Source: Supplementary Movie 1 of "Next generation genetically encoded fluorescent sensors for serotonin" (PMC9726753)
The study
The authors build fluorescent protein sensors for serotonin (5-HT) from the human 5-HT1A receptor, replacing its third intracellular loop with a circularly permuted GFP. They screen variants with different linkers in cultured cells, then test chosen sensors in cells, brain slices and mice.

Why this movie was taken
It is part of the basic description of the variant picked from the screen (mutant M34). Human embryonic kidney (HEK) cells express the sensor, shown in green; it is designed so that its fluorescence changes when serotonin binds. Cells were bathed in buffer and 800 nM serotonin was applied once by perfusion; the label "5-HT" in the frame marks the application. Single panel, one field of cells. Images were taken at 1 frame per second over about 120 s, and the movie plays faster than real time. No clock is printed. Scale bar 10 µm.

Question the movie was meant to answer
Where in the cells is the sensor's fluorescence, and does it change, and how, when serotonin is added?

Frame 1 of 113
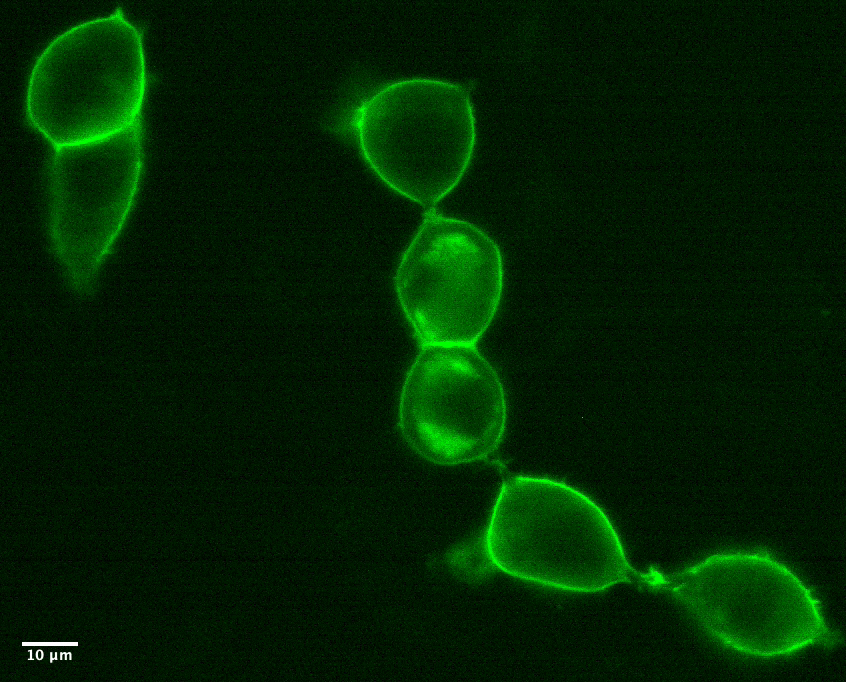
These HEK cells have been made to build a serotonin sensor: the human 5-HT1A receptor, a seven-helix membrane protein, with circularly permuted GFP in place of its third intracellular loop. The serotonin site faces the outside of the cell and the GFP sits just inside the membrane. In receptors of this family, agonist binding swings the cytoplasmic ends of helices 5 and 6, the two that hold this loop. That movement should alter the surroundings of the GFP chromophore and so its brightness, without any new protein being made. The 800 nM serotonin pulse will test this.

No "5-HT" label is present, so the cells are at rest, and the sensor is already clearly fluorescent. In most cells it is brightest in a thin rim, showing that the receptor folds and is exported to the plasma membrane. It is stronger where neighbours touch, probably because two sensor-bearing membranes lie together there, and it continues into the thin processes linking cells. The two middle cells of the chain differ: their bright internal patches outshine their free rims, and in the lower one they curve around a darker, probably nuclear, region. These are probably sensor still in the ER or Golgi, a pool that charged serotonin should not readily reach within seconds.

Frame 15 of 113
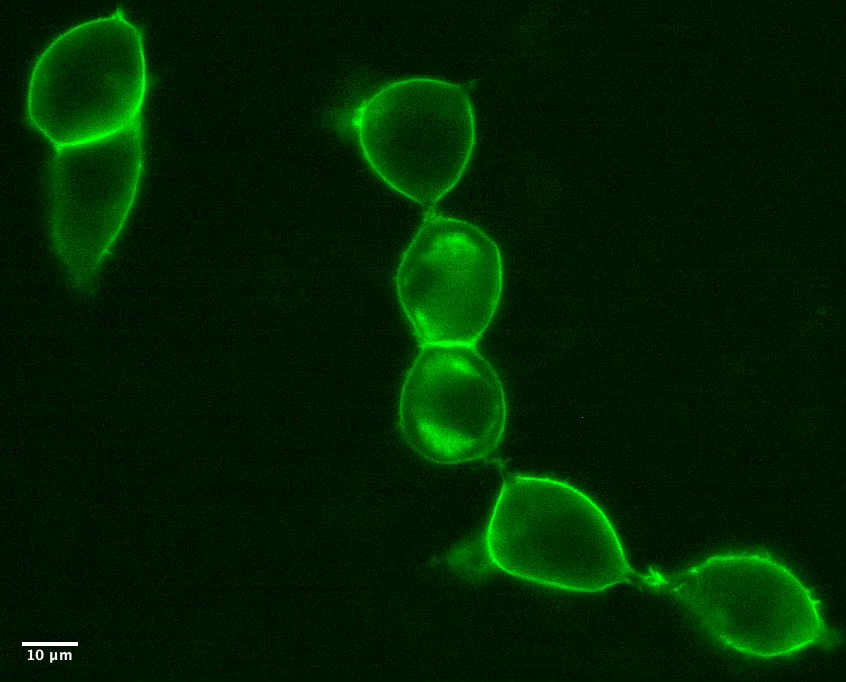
The sensor stays close to its resting state for these roughly 14 seconds: no "5-HT" label has appeared, and neither the membrane rims nor the contacts between neighbours brighten. Most rims and both broad contacts keep their brightness to within a few per cent. The exceptions are the end cell next to the middle pair and the strand linking the last two cells of the chain, which have slipped by nearly a tenth, too small and local a change to interpret yet.

This near-steadiness gives the baseline for the serotonin test. Without added agonist, the receptors probably keep shifting briefly between conformations, but across the many molecules in each membrane this averages to a constant GFP output, and that resting output is already high enough to trace every cell. The internal patches in the two middle cells also keep their place and shape. Export of new receptor to the surface generally takes many minutes, so it should add little to the rims on this timescale. A change within seconds of serotonin arriving, in either direction, would therefore be better explained by sensor already at the membrane.

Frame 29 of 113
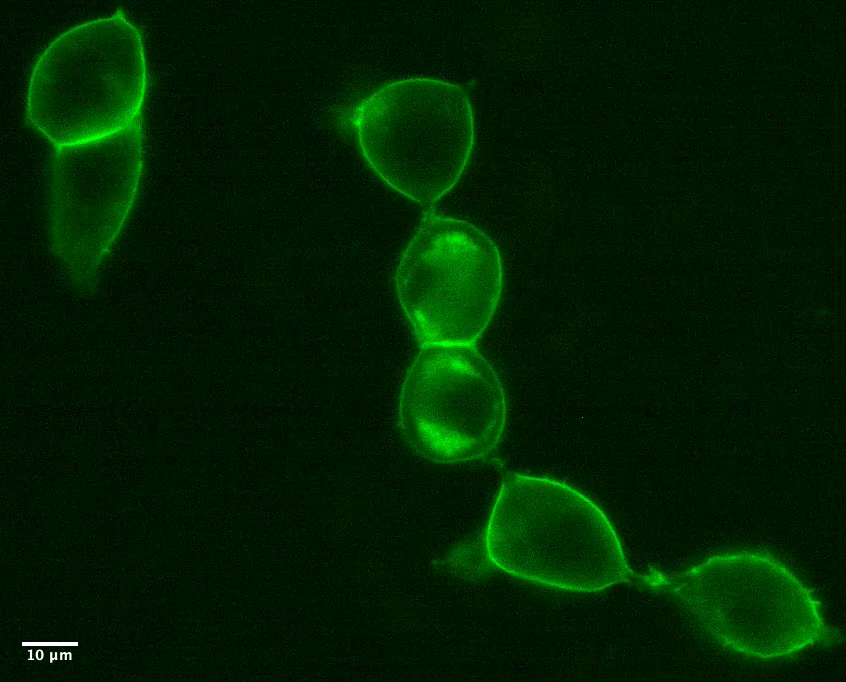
The surface sensor has begun to lose brightness although no "5-HT" label has appeared. The rims stayed nearly level to about 18 s, then faded in every cell, and by 28 s they have lost roughly a fifth to a third of their starting brightness. The processes linking cells fade with them. The internal patches of the two middle cells have lost only about 1 to 10%, and the broad contacts between neighbours about a tenth, with the middle pair's contact dimming at its ends before its middle, although the middle is near the top of the display range.

Photobleaching fits poorly, because it should have started with the first frames and reached the internal pool too. A small focus shift could weaken thin, edge-on membranes first, but the rims have not clearly broadened. Another possibility is that a little serotonin is already reaching the cells ahead of the label and dimming the surface receptors; that is a guess, since nothing here reports the drug itself. No obvious new spots gather beneath the membrane and the cells keep their outlines, so receptor withdrawal is unlikely. The baseline is not flat, so any later response must be separated from this fall.

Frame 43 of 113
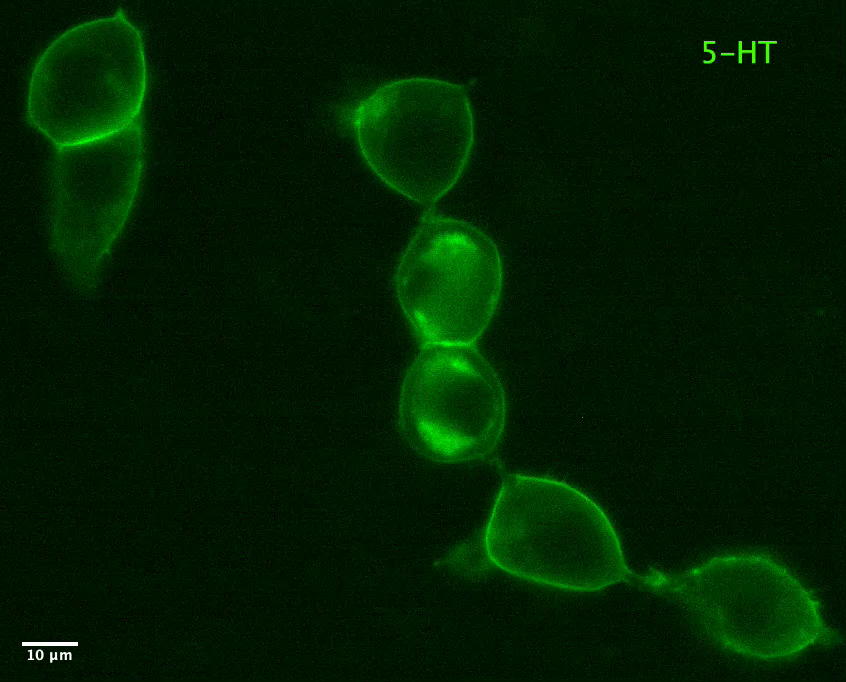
Serotonin application is now marked, and a steep fall in surface sensor brightness has begun. The earlier fade flattened at about 32 s, with the rims near 72% of their starting level, and they held there until the "5-HT" label appeared at 39 s. Within about 2 seconds the rims of all cells began dropping again, and by 42 s they have lost a further fifth of what remained. The contact in the separate pair of cells has fallen less. The internal patches of the two middle cells lose only a few per cent, and the cells keep their shape.

The sudden restart just after the label, in every cell, points to serotonin reaching receptors at the surface and dimming them. Photobleaching cannot easily explain a pause followed by a faster fall, or the sparing of the internal pool. The slower lag at the contact would fit serotonin having to diffuse into the narrow cleft between the cells. The earlier, unlabelled step remains unexplained: early arrival of some serotonin would fit its surface pattern, but a focus change cannot be excluded.

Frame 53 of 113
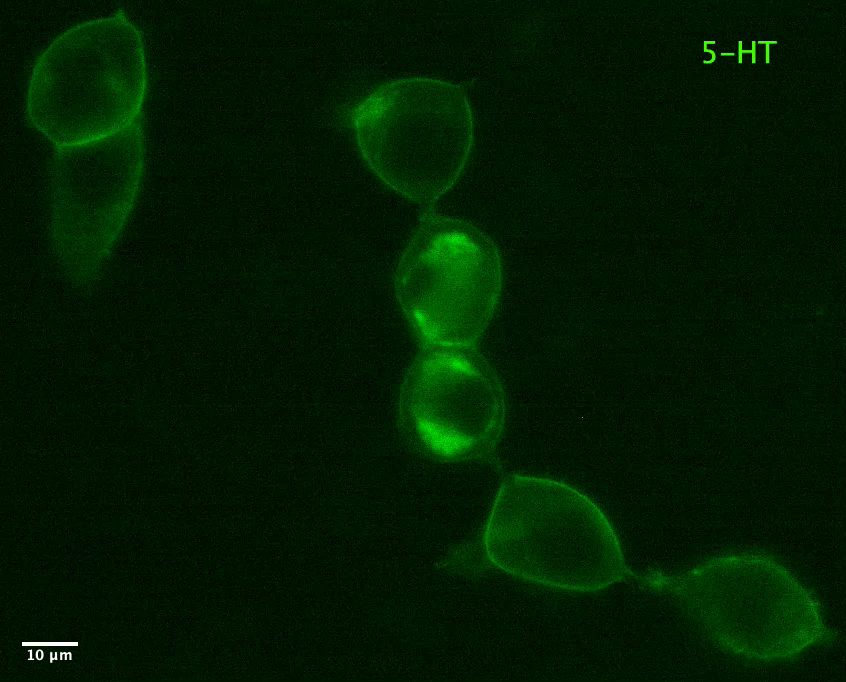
The surface sensor has switched to a dimmer state, as expected if serotonin has reached the receptors and bound. The rims and linking processes of every cell fall together, half-way within about 4 seconds of the label and nearly complete by 47 s, then change little. The rims end near 40% of their starting brightness, against 72% just before the label. The broad contacts follow later: in the separate pair the contact reaches its half-way point about 2 seconds after the free rims, probably because serotonin must diffuse into the narrow cleft. The internal patches of the two middle cells stay bright and lose only about 5 to 15% after the label, part of which probably comes from dimmed membrane above and below them. Bleaching or fading illumination should have dimmed them as much as the rims, and most outlines stay sharp, which argues against focus drift.

Agonist binding probably shifts helices 5 and 6 and strains the inserted GFP, perhaps letting solvent reach the chromophore or favouring its protonated, weakly excited form. Receptor endocytosis generally takes minutes, and no obvious new spots gather beneath the membrane, so the receptors have probably dimmed in place. The slowing suggests that binding is nearing equilibrium. This variant reports serotonin by darkening.

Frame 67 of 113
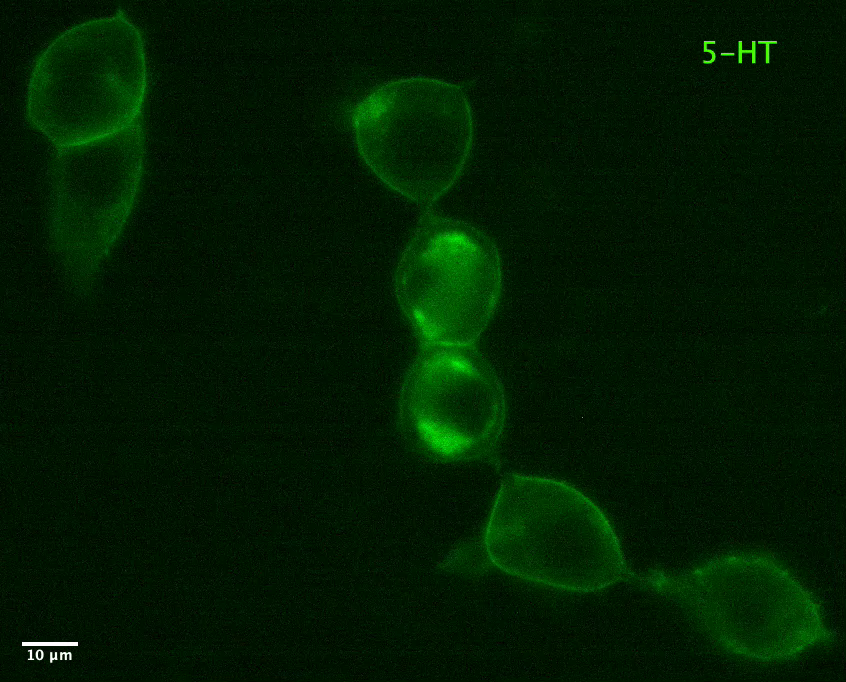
The surface sensor is holding its dim, serotonin-bound state: with the "5-HT" label still on, the rims and contacts stay faint but traceable from about 52 to 66 s, with almost no further fall and no recovery. This plateau supports a near balance between serotonin binding and leaving the receptors. It also weakens bleaching as the main cause of the earlier drop, since continued illumination should have kept dimming the rims.

The remaining rim signal could come from bound sensors that still fluoresce weakly, from receptors left unoccupied, or both; a single dose cannot separate these. No obvious new spots form beneath the membrane, so there is still no sign of internalisation. Other GPCR-based sensors have been reported not to internalise on ligand binding or couple to G-protein and arrestin pathways (PMC8505436), which may help keep these receptors at the surface. The internal patches remain bright, as expected for a pool serotonin cannot reach. Removing the serotonin would test reversibility.

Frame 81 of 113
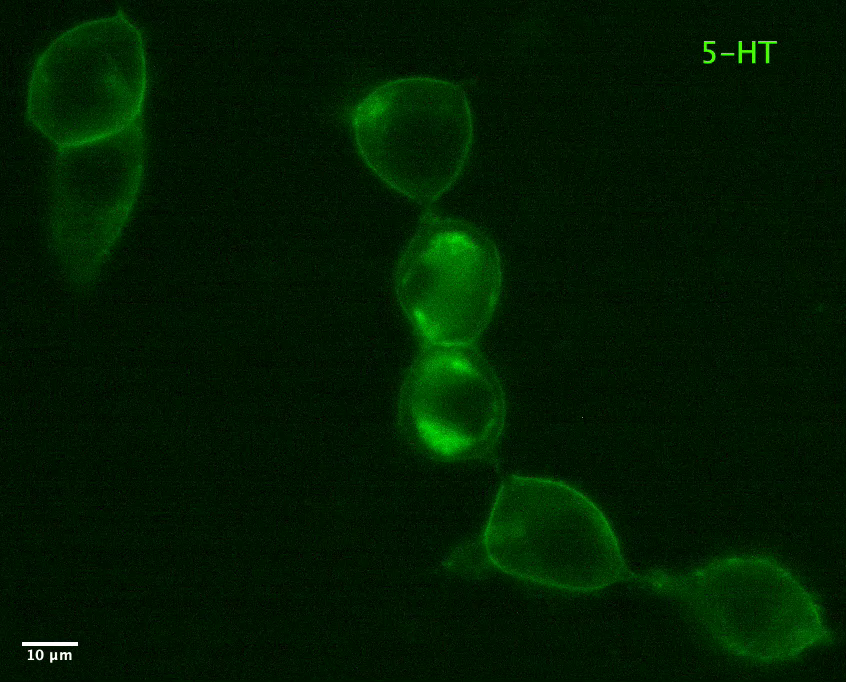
The surface sensor stays in its dim, serotonin-bound state for another 14 seconds or so. With the "5-HT" label still on, the rims, contacts and linking processes neither recover nor clearly fall further in any cell, and the internal patches keep their brightness and place.

The plateau has now lasted roughly 30 seconds. Individual serotonin molecules probably keep leaving and rebinding, with the supply in the bath holding average occupancy steady. The movie gives one dose, so it does not report the sensor's affinity. If that affinity is well below 800 nM, most accessible receptors are now occupied, and much of the remaining rim glow would come from bound sensors that are dimmed rather than dark.

The rims remain continuous, with no obvious build-up of spots beneath them, so surface loss still looks unlikely, although receptor uptake could be too slow to show yet. Reversibility remains untested while serotonin is present.

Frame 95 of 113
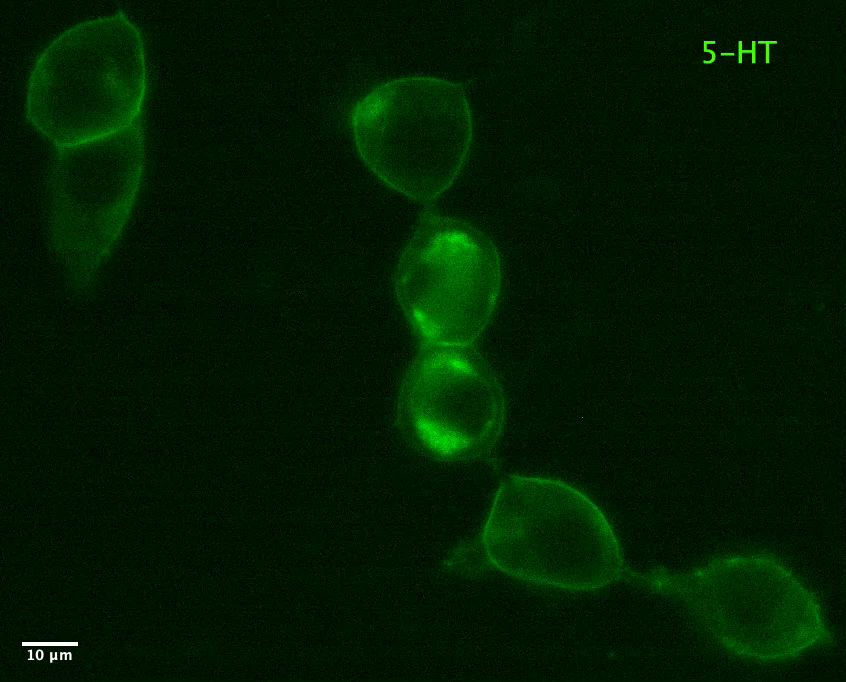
The surface sensor remains dim and serotonin-bound, with the "5-HT" label still on. Over these 14 seconds or so, the rims, contacts and linking processes show no recovery and at most a trace of further fading, small enough to be slow bleaching.

The response has now held for about 45 seconds, so the bound conformation shows no sign of relaxing back while agonist is present. Perfusion probably keeps replenishing serotonin, and HEK cells are not known for strong serotonin uptake, so occupancy should stay steady.

The internal patches of the two middle cells still show no delayed dimming to match the surface drop. This fits poor entry of serotonin into the cell, but I treated the pool too simply as a control: some of it could be immature or misfolded receptor that would not respond even if serotonin arrived. The rims also stay continuous, without spots gathering beneath them.

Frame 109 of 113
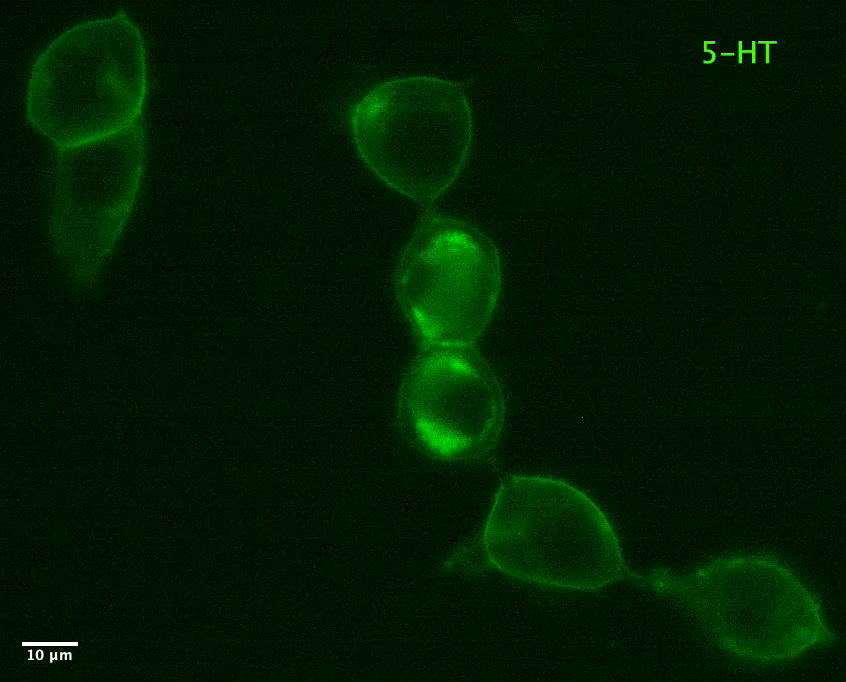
The surface sensor stays in its dim, serotonin-bound state, about a minute after it darkened. The "5-HT" label is still on, and from about 94 to 108 s the rims, contacts and linking processes change no more than they flicker between frames. The internal patches of the two middle cells also keep their brightness and place, so the response remains largely confined to sensor that faces the bath.

Serotonin has not been removed, so reversibility stays untested here, and the lasting dimness fits continued occupancy but cannot by itself exclude a slow or irreversible change in the sensor. A buffer-only perfusion or a receptor blocker would show how much of the drop needs serotonin binding, which matters because nearly half of the total loss at the rims came before the label. The strongest evidence remains the timing of the second fall: the surface signal, level for several seconds, dropped in all cells within seconds of the label and then levelled off, while the rims stayed continuous and no obvious new spots gathered beneath them.

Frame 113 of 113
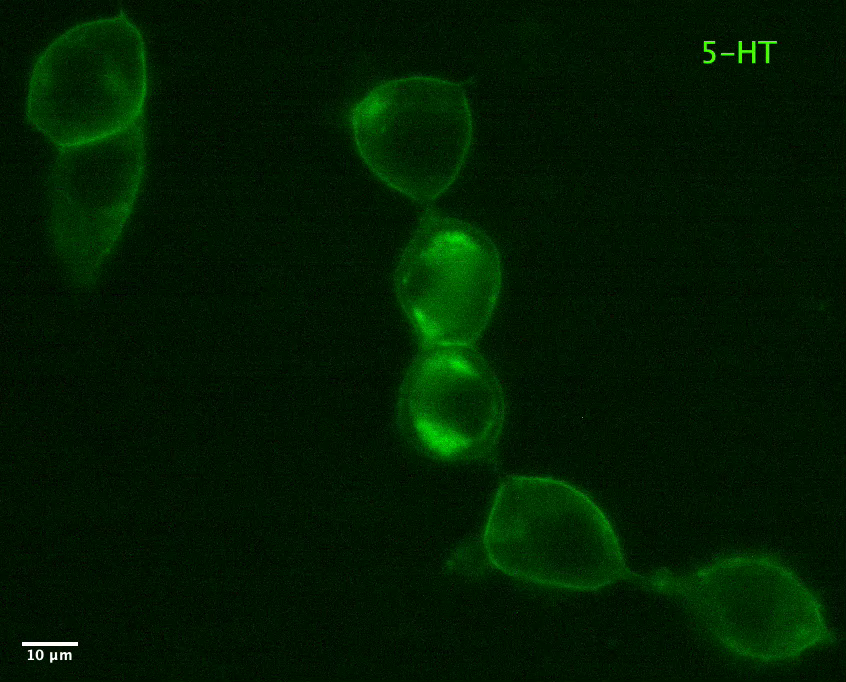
The surface sensor ends the recording still in its dim, serotonin-bound state. Over the last 4 seconds, the rims, contacts and linking processes neither recover nor fade further, and the internal patches of the two middle cells stay bright. The cells also keep their shape and contacts, so a minute of agonist produces no visible withdrawal of receptor.

The movie therefore places the responsive sensor at the plasma membrane, with a largely unresponsive pool inside some cells that is probably in the ER or Golgi. Surface fluorescence falls by a further 45% or so within about 10 seconds of the label, in all cells, and the dimming lasts while the label is on. Serotonin binding is the best explanation of that fall, probably through a helix shift that leaves the GFP chromophore less fluorescent; the smaller fade before the label has no proven cause. A sensor that is bright at rest and darkens on binding would suit tissue where resting serotonin is low, because unbound receptors remain easy to see. Reversibility, selectivity and dose dependence need other experiments.

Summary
These HEK cells carry a serotonin sensor, the 5-HT1A receptor with circularly permuted GFP in place of its third intracellular loop. Before serotonin, the sensor glows at rest around the plasma membrane of every cell, at contacts and along linking processes. The two middle cells of the chain also hold a bright internal pool, probably ER or Golgi. The surface then dims in two steps. The rims are nearly level to about 18 s, fade to roughly 72% of their start by about 32 s, and hold there. The "5-HT" label appears at 39 s, and within about 2 seconds the rims of all cells fall again, most of the way by 47 s, to about 40% of their start. Binding probably moves helices 5 and 6 and leaves the chromophore less fluorescent. The rims then stay dim but continuous until the end at about 112 s, consistent with sustained occupancy. The internal pool dims far less. Cell shapes and contacts barely change, so receptor loss is an unlikely cause.

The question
The sensor lies at the plasma membrane of all the cells, with a substantial internal pool in the two middle ones (frames 1 and 29). After serotonin, surface fluorescence falls by a further 45% or so within about 10 seconds of the label and stays low, while internal fluorescence remains bright (frames 53, 67 and 113, against 39). The movie answers location and direction of change clearly. It answers cause only partly: nearly half of the total rim loss preceded the label, small focus drift is possible, and there is no buffer-only control. The steep fall after the label, following a level stretch, still makes serotonin binding the best explanation of that step. The label stays on to the end, so this movie does not test reversibility, dose dependence or selectivity. In the paper's movie of repeated 5 µM pulses (Supplementary Movie 2), the same sensor dims after each pulse and largely recovers between them.

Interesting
First, the fade before the label is large, about 28% at the rims, and is strongest in the same membranes as the later fall. It pauses before the label, which bleaching would not do, and the pre-label baseline in the repeated-pulse movie loses only about 3%. Some serotonin arriving early is a good guess and a focus change a weaker one; confidence is low. A dye in the serotonin solution and a buffer-only run would decide.

Second, the contact in the separate pair of cells dims about 2 seconds later than the free rims, and the middle pair's contact fades from its ends first. This suggests that serotonin diffuses into the narrow clefts between cells. I am fairly sure of the lag, less so of the ends-first pattern, because the brightest part of that contact starts near the top of the display range. Faster imaging at lower gain during a rapid pulse would measure the delay.

Third, the two middle cells combine large internal pools with comparatively weak rims, perhaps because high expression saturates export or folding is poor; confidence is moderate. A smaller patch beneath the membrane of the end cell beside them stands out more as its rim fades, but it is visible before the label and loses brightness rather than gaining it, so it gives no evidence of uptake. Varying expression, ER and Golgi markers, and a membrane-permeant 5-HT1A agonist would show where these pools sit and whether they can respond.

